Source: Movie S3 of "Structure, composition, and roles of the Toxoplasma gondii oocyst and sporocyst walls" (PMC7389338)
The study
A review of how the walls of the oocyst and of the sporocysts inside it protect the parasite in the environment and what happens to them in the host gut. A sporulated oocyst (about 11 × 13 µm) holds two sporocysts (about 6 × 8 µm), each with four crescent-shaped sporozoites and a residual mass.

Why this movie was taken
To watch a free sporocyst, one outside any oocyst, in excystation fluid, which partly mimics the host gut; the text refers to bile treatment. Three-month-old VEG strain oocysts were mildly sonicated, giving intact oocysts and a few free sporocysts. This is a single grey, label-free view taken from the wider field of Movie S2 (20x lens). The clock gives seconds after adding the fluid, from 123 to 515 s; frames are 1 s apart except one 10 s gap. Scale bar 10 µm. Objects are not labelled; by size, the smaller oval body above the centre is probably the free sporocyst and the larger round one an oocyst.

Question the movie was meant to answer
What happens to the free sporocyst and its contents over time in this fluid?

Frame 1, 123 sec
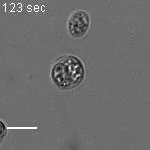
The free sporocyst still appears closed 123 s into the excystation fluid. It is probably the smaller oval body, roughly 7 × 9 µm by the scale bar, with an unbroken outline and grainy contents packed up to the wall. Its four sporozoites and residual mass cannot be told apart in this label-free view. The grain is probably the refractile stores of the sporozoites and residuum, such as amylopectin granules and lipid.

The larger round body, about 11 µm across, fits an oocyst. Its smooth wall shows no visible gap, and its strongly refractile contents are probably two overlapping sporocysts.

From other work, the two walls open differently. The oocyst wall is a tough bilayer of cross-linked proteins and lipids that shields the parasite in the environment and usually needs mechanical damage to give way. The sporocyst wall is built of curved plates joined at sutures; in the host gut, bile and enzymes make these seams part, and the plates curl inward, freeing the sporozoites to invade the intestinal lining.

Sonication has already removed the outer barrier from the free sporocyst, so the fluid reaches its sutures directly. The experiment asks whether that is enough to open it and activate the sporozoites, with the neighbouring oocyst as a useful comparison.

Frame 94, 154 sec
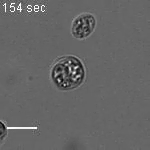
The free sporocyst is still closed at 154 s, but its contents no longer look static. Its grain takes on a new arrangement every few seconds, while the wall stays an unbroken oval of about the same size. The neighbouring oocyst keeps almost the same internal pattern throughout, so a general focus change is an unlikely cause.

One explanation is that the sporozoites are beginning to move and are pushing their granules and the residual mass around. In other work, bile stimulates sporozoite motility. The other is that the loose sporocyst is simply rolling: it drifts about 2 µm and its long axis tilts and wobbles. Thermal motion or slight flow could do that to a body this size, and each turn would bring different granules into focus. This interval cannot separate the two.

No seam has visibly parted, so any action of the fluid on the sutures has not yet opened the wall. The oocyst does not shift, probably because it is resting on or stuck to the glass.

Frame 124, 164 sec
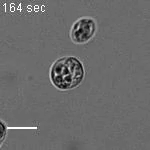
Both walls still hold at 164 s, and the free sporocyst has not begun to excyst. Until about 162 s its granules keep changing arrangement while the oocyst's stay put, and the sporocyst drifts about 1.5 µm closer to the oocyst. Rolling of a loose body and stirring by sporozoites both remain possible.

The abrupt change at 162–164 s hits both bodies together, so it is almost certainly a focus shift, not a response to the fluid. The sporocyst's faint outline at 162 s belongs to the same shift: by 164 s its rim is again a complete oval of similar size.

The new plane shows more of the anatomy. An oblique boundary now splits the oocyst's contents into two compartments, strengthening the case for two sporocysts packed side by side under one intact wall. In the free sporocyst, the fine grain now looks like a few coarse, partly elongated masses, possibly sporozoite bodies around the residuum, though they cannot be counted.

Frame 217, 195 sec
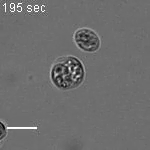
The free sporocyst is still closed at 195 s, but it is now clearly turning as a whole. Its long axis swings about 80–90° in one direction over 31 s, while it drifts some 3 µm, ending closer to the oocyst. By rough estimate, thermal motion in warm fluid would typically turn a body this size about 30° in this time, so the swing is unusually large, though the drift is not. Gentle flow may have added to it. Sporozoites pushing inside might contribute, but the granules also change in ways that rolling about the long axis could explain.

From about 185 s its contents include elongated bands lying roughly lengthwise, as expected for crescent-shaped sporozoites packed along the sporocyst, though individuals remain uncountable.

After another early focus shift affecting both bodies, the oocyst's pattern holds still. A pale crescent now separates part of its contents from the outer wall, probably the space around the sporocysts seen in this plane rather than swelling or opening.

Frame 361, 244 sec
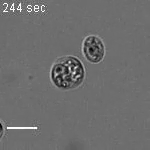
The sporocyst wall still holds at 244 s, so two minutes' more exposure to the fluid since the movie began has produced no visible parting of the sutures. The rim stays a complete oval of about 7 × 9 µm, with no curling plate or emerging sporozoite.

Its contents keep rearranging: the lengthwise bands give way to fine grain by 203 s, and a compact dark body near the middle shows at 212 s, fades, and one like it shows again at 244 s. It may be part of the residual mass or a sporozoite seen end-on. Its return suits a rolling sporocyst, but stirring by sporozoites could do the same.

The sporocyst skirts the oocyst by about 4 µm and turns roughly 40°, mostly after 212 s. Thermal motion can account for both over 49 s, so no sustained flow is needed here. The oocyst's contents and wall do not change.

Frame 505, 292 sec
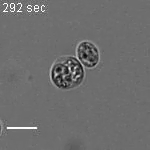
The sporocyst has still not excysted at 292 s. Its wall remains a complete oval of about 7 × 9 µm, with no gap at a suture and no curling plate, so the bile-containing fluid has produced no visible opening almost five minutes in.

The contents now look steadier. The compact dark body is lost in fine grain at 252 s, then from 268 s stays near the same place beside the midline while the sporocyst shifts and tilts. Contents carried along with the shell argue against vigorous stirring by sporozoites, at least over these 24 s. The earlier disappearance fits rolling, although slow or brief sporozoite movement is not excluded.

The sporocyst first drifts slightly away, then approaches until its rim meets the oocyst's in this view. Its tilt wobbles back and forth with little net turn, which suits thermal motion better than steady flow. Neither wall visibly deforms, and the two may lie at different depths, so adhesion is unproven. The oocyst keeps its wall and internal pattern.

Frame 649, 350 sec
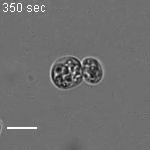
The sporocyst remains unexcysted at 350 s. Its rim stays oval wherever it can be followed, with no curling plate and no sporozoite outside. The side facing the oocyst is now partly hidden, so a small opening there could be missed.

The contents are rearranging again, so the steadiness I noted up to 292 s was brief. The compact dark body is lost by 309 s, and dark lengthwise masses, possibly sporozoites, stand out at 326–334 s before breaking into grain. The long axis tilts only modestly, and the pattern still changes between 342 and 350 s when the sporocyst hardly moves. That makes sporozoite stirring somewhat more plausible, but rolling about the long axis would also do it.

The sporocyst shifts about 6 µm round the oocyst, pausing and backing up slightly on the way, then settles with their rims overlapping. It probably lies slightly above or below the oocyst's edge; temporary sticking is possible. The oocyst's wall and contents stay unchanged.

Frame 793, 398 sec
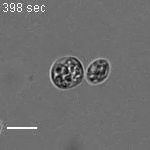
The sporocyst is still closed at 398 s, and it has come free of the oocyst, which lets its whole wall be checked. The overlap is gone by 366–374 s, and a clear gap about 1 µm wide shows at 382 s. The flank hidden at 350 s carries an unbroken rim with no parted suture, so the unseen opening I allowed for there is now unlikely. Any sticking between the walls was brief.

Its centre moves only about 2 µm and partly back again, as thermal motion could produce. The long axis swings some 60° the same way, mostly after 366 s. Thermal turning would typically reach about 40° in this time, so the swing is large but needs no flow to explain it. Sporozoites confined by a closed wall could at most rock it.

The grain keeps rearranging as the sporocyst turns, with dark lengthwise masses again at 398 s, so the turning itself may account for the change and sporozoite activation stays unproven. The oocyst is unchanged.

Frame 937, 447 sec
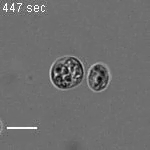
The sporocyst is still unexcysted at 447 s, about seven and a half minutes into the fluid. Its rim is again a complete oval of about 7 × 9 µm, with no curling plate or free sporozoite. In other coccidia excystation can take many minutes, so sutures that look intact now may still be weakening below what this view resolves.

The sporocyst meets the oocyst a second time: their rims touch by 406–414 s, overlap at 423–431 s, and are about 1 µm apart at 447 s. This second release again argues against lasting adhesion between the walls. The long axis wobbles at first, then turns back some 50° from 423 s, about half of it after 439 s as the sporocyst comes away. That is brisk, but within reach of thermal motion for a body this size.

Lengthwise dark bands, probably sporozoites, stand out at 431–439 s, and a compact dark body replaces them by 447 s. Over most of these seconds the grain changes only slowly, so nothing here demonstrates sporozoite motility. The oocyst remains closed and unchanged.

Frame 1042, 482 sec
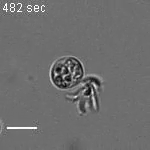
The free sporocyst has excysted: its wall is whole at 480 s and open at 481 s, eight minutes into the fluid. The contents stir first. Until about 462 s the grain changes little from one second to the next, but from 463 s it is rearranged almost every second, even in seconds when the body hardly drifts or turns, while the oocyst's pattern holds still. Rolling does not easily explain so abrupt a change, so the sporozoites are probably moving vigorously through the last 18 s or so of confinement. From about 476 s the sporocyst also becomes roughly 1 µm narrower at nearly the same length. The wall may be yielding or deforming before it parts, though tilting could contribute.

Then two narrow, nearly straight arms splay out, probably wall plates curling lengthwise. The arched band beside the oocyst and a blunt curved body between the arms fit crescent-shaped sporozoites. The compact dark body near the junction could be a sporozoite seen end-on or residual mass, so I cannot count four.

The fluid probably weakened the sutures and sporozoite pushing may have helped them fail; the order of events fits this but does not prove it. Tension stored in the plates could explain the speed.

The oocyst stays closed with its contents unchanged, so its own sporozoites show no activation yet.

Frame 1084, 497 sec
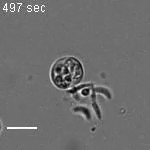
The opened sporocyst is now coming apart into its wall and its sporozoites. Two straight, narrow arms meet at a point from about 488 s. At about 10 and 12 µm they are too long for sporozoites, and one shows a paired outline at 491–494 s. They are probably wall plates rolled up along their length and still joined at one corner, as expected when the sutures part and the plates curl. The inner sporocyst wall is known to consist of four curved plates joined by suture lines (PMC5027544), so each arm may hold more than one.

The crescent beside the oocyst swings away from it by 489 s and reverses its curvature by 497 s. A second, about 6–7 µm long, stays beside the compact body, then turns sharply and detaches after 494 s. Their independent movements suggest active flexing or twisting, though passive rolling may contribute. A dark segment along one arm may be a third sporozoite or a second plate; a fourth is not clear.

Small granules appear around the wall from about 487 s, with more by 497 s, probably shed as the residual mass breaks up. The compact body stays between the plates and could be a sporozoite seen end-on or remaining residuum. The oocyst remains closed.

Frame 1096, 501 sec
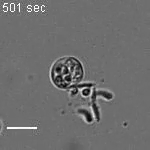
The opened wall is holding together as a frame while the sporozoites loosen from it. The two rolled plates still meet near their corner; the one beside the oocyst turns only about 10°, showing no sign of re-closing.

A new body drops clear of that plate's end. It hangs below the plate as a short rod at 498–499 s and is a compact, ring-like spot by 501 s. It could be a fourth sporozoite tilting nearly end-on, though a residual fragment or a curled wall edge would look similar. The tapered segment along the other plate, about 5–6 µm long, still fits a third.

The two clear sporozoites travel little. The outer one dips toward its plate until 499 s, then swings back and looks straighter by 501 s; the lower one shifts about 1 µm toward the other plate's tip. Flexing is possible, but thermal motion and rolling of a curved body could explain this too, and neither shows directed gliding. The oocyst remains closed.

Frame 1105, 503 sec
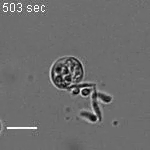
The freed sporozoites are shifting position around the opened wall, but none is leaving it. The lower sporozoite's thinner end drops by 502 s; then its blunt end moves about 1.5 µm to meet the plate's tip, and the body turns some 20° and looks straighter. The outer one dips about 1 µm at its far end, mostly by 502 s, and also straightens. These could be active flexes, but a curved body rolling on its axis would look straighter too. Apicomplexan parasites normally glide apical end first, so a short blunt-end-first shift probably is not gliding. A nearby particle moves the opposite way, so a shared current is unlikely to explain everything.

The ring-like body beside the oocyst shifts under 1 µm toward the compact body and remains unidentified. The dark segment on the lower plate tilts with it and now looks continuous with it, so my third sporozoite is less secure. The plates stay joined, and the oocyst remains closed.

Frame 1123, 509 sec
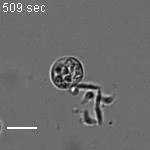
At least one freed sporozoite now appears to be flexing actively. The lower one stays a club-shaped rod until 507 s, then by 509 s folds into an L about 7 µm long, with arms nearly at right angles and one end still at the plate's tip. Rolling a crescent into side view could exaggerate the curve, but so tight a bend within about 2 s is the best evidence of motility since the wall opened. The outer sporozoite straightens and curves again, rocking without leaving; neither shows directed gliding.

The compact body between the plates turns out a tapered tail by 509 s, so it is probably a sporozoite previously seen near end-on rather than residual mass. The round body beside the oocyst remains compact; it appeared as a short rod before rounding up, so it may be another sporozoite seen end-on, but this is unsettled. Small loose granules still drift nearby, and these are the likeliest remains of the residuum.

The joined plates turn together by about 10° and shift 1–2 µm away from the oocyst, mostly after 507 s. Sporozoite pushing may contribute, as may flow or thermal motion. The oocyst stays closed.

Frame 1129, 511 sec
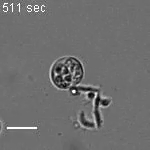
The lower sporozoite keeps its strong bend but rounds it out: the L seen at 509 s becomes a smoother, wider J still about 7 µm long, with one end at the plate's tip. A curve that tightens and then eases within a few seconds suits active flexing, although slight rolling of a curved body could do the same. Much of its roughly 1 µm shift is shared with the joined plates, so the cell is being carried with the frame or may be tethered to it, not gliding away.

The other bodies probably tilt in depth. The one between the plates loses most of its tail and looks compact again, as a sporozoite swinging back toward end-on would. The outer sporozoite shortens to a stubby half-moon, a change too fast for real shortening to be likely. The round body beside the oocyst becomes a bright spot with a dark rim, so residuum and an end-on sporozoite both remain possible.

The oocyst stays closed.

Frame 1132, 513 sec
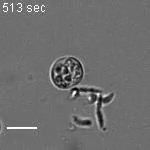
The lower sporozoite has now come free of the wall. The end that rested against the plate's tip pulls away by 512 s and is about 2 µm clear at 513 s, partly because the joined plates shift roughly 1 µm the other way. The tether I allowed for at 511 s is therefore unlikely, or it was brief. As it separates, its J opens into a shallow crescent about 6 µm long and its thinner end swings outward by some 3 µm. Bending and then straightening again favours active flexing, though rolling would also flatten the curve. Its centre moves only about 1 µm, so gliding is not shown.

The outer sporozoite regains a pointed crescent about 5 µm long, which supports tilting rather than real shortening at 511 s. The body between the plates gains a bright spot like that of the body beside the oocyst, so both may be sporozoites seen nearly end-on, but residuum remains possible for either. The plates stay joined and the oocyst closed.

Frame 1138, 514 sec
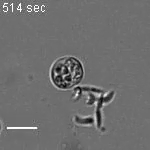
The lower sporozoite stays free of the wall but is not leaving it. The gap to the plate that opened at 513 s shrinks from about 2 µm to 1 µm as the plate's tip swings back by almost 1 µm and the cell shifts about as far, its blunt end still toward the plate. The cell turns nearly 10° one way while the plate turns the other, so they do not move as one piece. Its shallow curve and 6 µm length barely change; this second adds no evidence of flexing or gliding, and thermal motion could account for such steps.

The body between the plates now shows as a curved half-moon about 4 µm long. That strengthens its case as a sporozoite tilting out of end-on view, rather than residuum. The body beside the oocyst shows a dark, hooked edge but remains unidentified.

The outer sporozoite keeps its shape, the plates stay joined and the oocyst stays closed.

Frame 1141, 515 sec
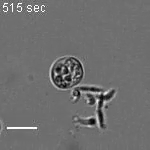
The freed sporozoites are still tilting and bending beside the opened wall as the movie ends, and none has glided away. The lower one's thinner end fades into a pale spot within this second while its blunt end stays dark, so that end has probably swung out of the focal plane by tilting or flexing; a small particle over the tip could look similar. Its blunt end and the lower plate move about 0.7 µm the same way, so the narrow gap between them persists.

The body beside the oocyst now shows a ring-like head and a curved tail, about 4 µm in all. That favours a fourth sporozoite tilted in depth over residuum; the small granules scattered since the opening are then the likeliest remains of the residual mass. The plates remain joined.

Overall, the free sporocyst stirred inside for some 18 s and then opened abruptly at about eight minutes, while the oocyst stayed closed and inert at 515 s. Its outer wall may be slowing the fluid, but a closed outline is not proof of shelter: in another view of the same field, a sporocyst opened at about 280 s inside an oocyst whose wall still looked complete.

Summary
The sporocyst wall confines four sporozoites until its sutures part. Known from other work, bile and enzymes trigger this in the gut, and the plates then curl inward. Here the free sporocyst kept a complete oval rim from 123 to 480 s in excystation fluid. For most of that time its contents changed slowly while it rolled and drifted, which thermal motion can largely explain. From about 463 s the contents were suddenly rearranged almost every second, probably by vigorously moving sporozoites, and from about 476 s the body narrowed by roughly 1 µm. At 481 s the wall was open. Two straight arms, probably curled wall plates, stayed joined at a corner, and small granules, probably from the residual mass, scattered around them. Two sporozoites were clear, and two other bodies became plausible sporozoites by 514–515 s, tilted in depth. One cell folded into an L at 509 s, opened again and came clear of the plate by 513 s, which suggests active flexing. None visibly glided away by 515 s. The neighbouring oocyst stayed closed and its contents inert.

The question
The free sporocyst's contents become strongly active for about 18 s, then its wall opens within about one second at eight minutes and collapses into curled, still-joined plates that release the sporozoites. The opening is clear. The late stirring is clear as a change in the contents; that sporozoites drive it is the likeliest reading, because it also occurs when the body hardly turns. Earlier activity cannot be separated from rolling. The fourth sporozoite remains uncertain. The movie does not show that bile caused the opening, because there is no fluid-free control. Nor does the closed oocyst prove protection: in the same field another sporocyst opened at about 280 s inside an oocyst whose wall still looked complete, so fluid or its signal can pass a wall with no visible gap. Two other free sporocysts there opened at roughly 160–190 s and 308 s, so eight minutes is one value in a wide range.

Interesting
1. Stirring and narrowing precede an opening that takes about a second. Sporozoite pushing may load sutures already weakened by the fluid, with stored plate tension then released. The timing is secure, the mechanism a guess. Another free sporocyst in the field opened without a sustained surge, letting granules out through a gap over several seconds, so vigorous stirring may not be required. High-speed imaging with and without actin inhibitors would separate wall tension from pushing.

2. The two arms are about 10–12 µm long, longer than the closed sporocyst (about 9 µm), and remain joined. By rough calculation, half the oval's perimeter is about 12–13 µm, so plates may straighten lengthwise as they curl. The inner wall is known to have four plates (PMC5027544), so each arm may be more than one, with some sutures more resistant. I am moderately sure. Electron microscopy of freshly opened walls would test this.

3. The sporozoites probably flex but do not visibly glide for at least 33 s after opening. They may need surface contact or further activation, or simply more time. The lack of gliding is fairly certain, the cause is not. Longer calcium imaging on adhesive and non-adhesive surfaces would test it.

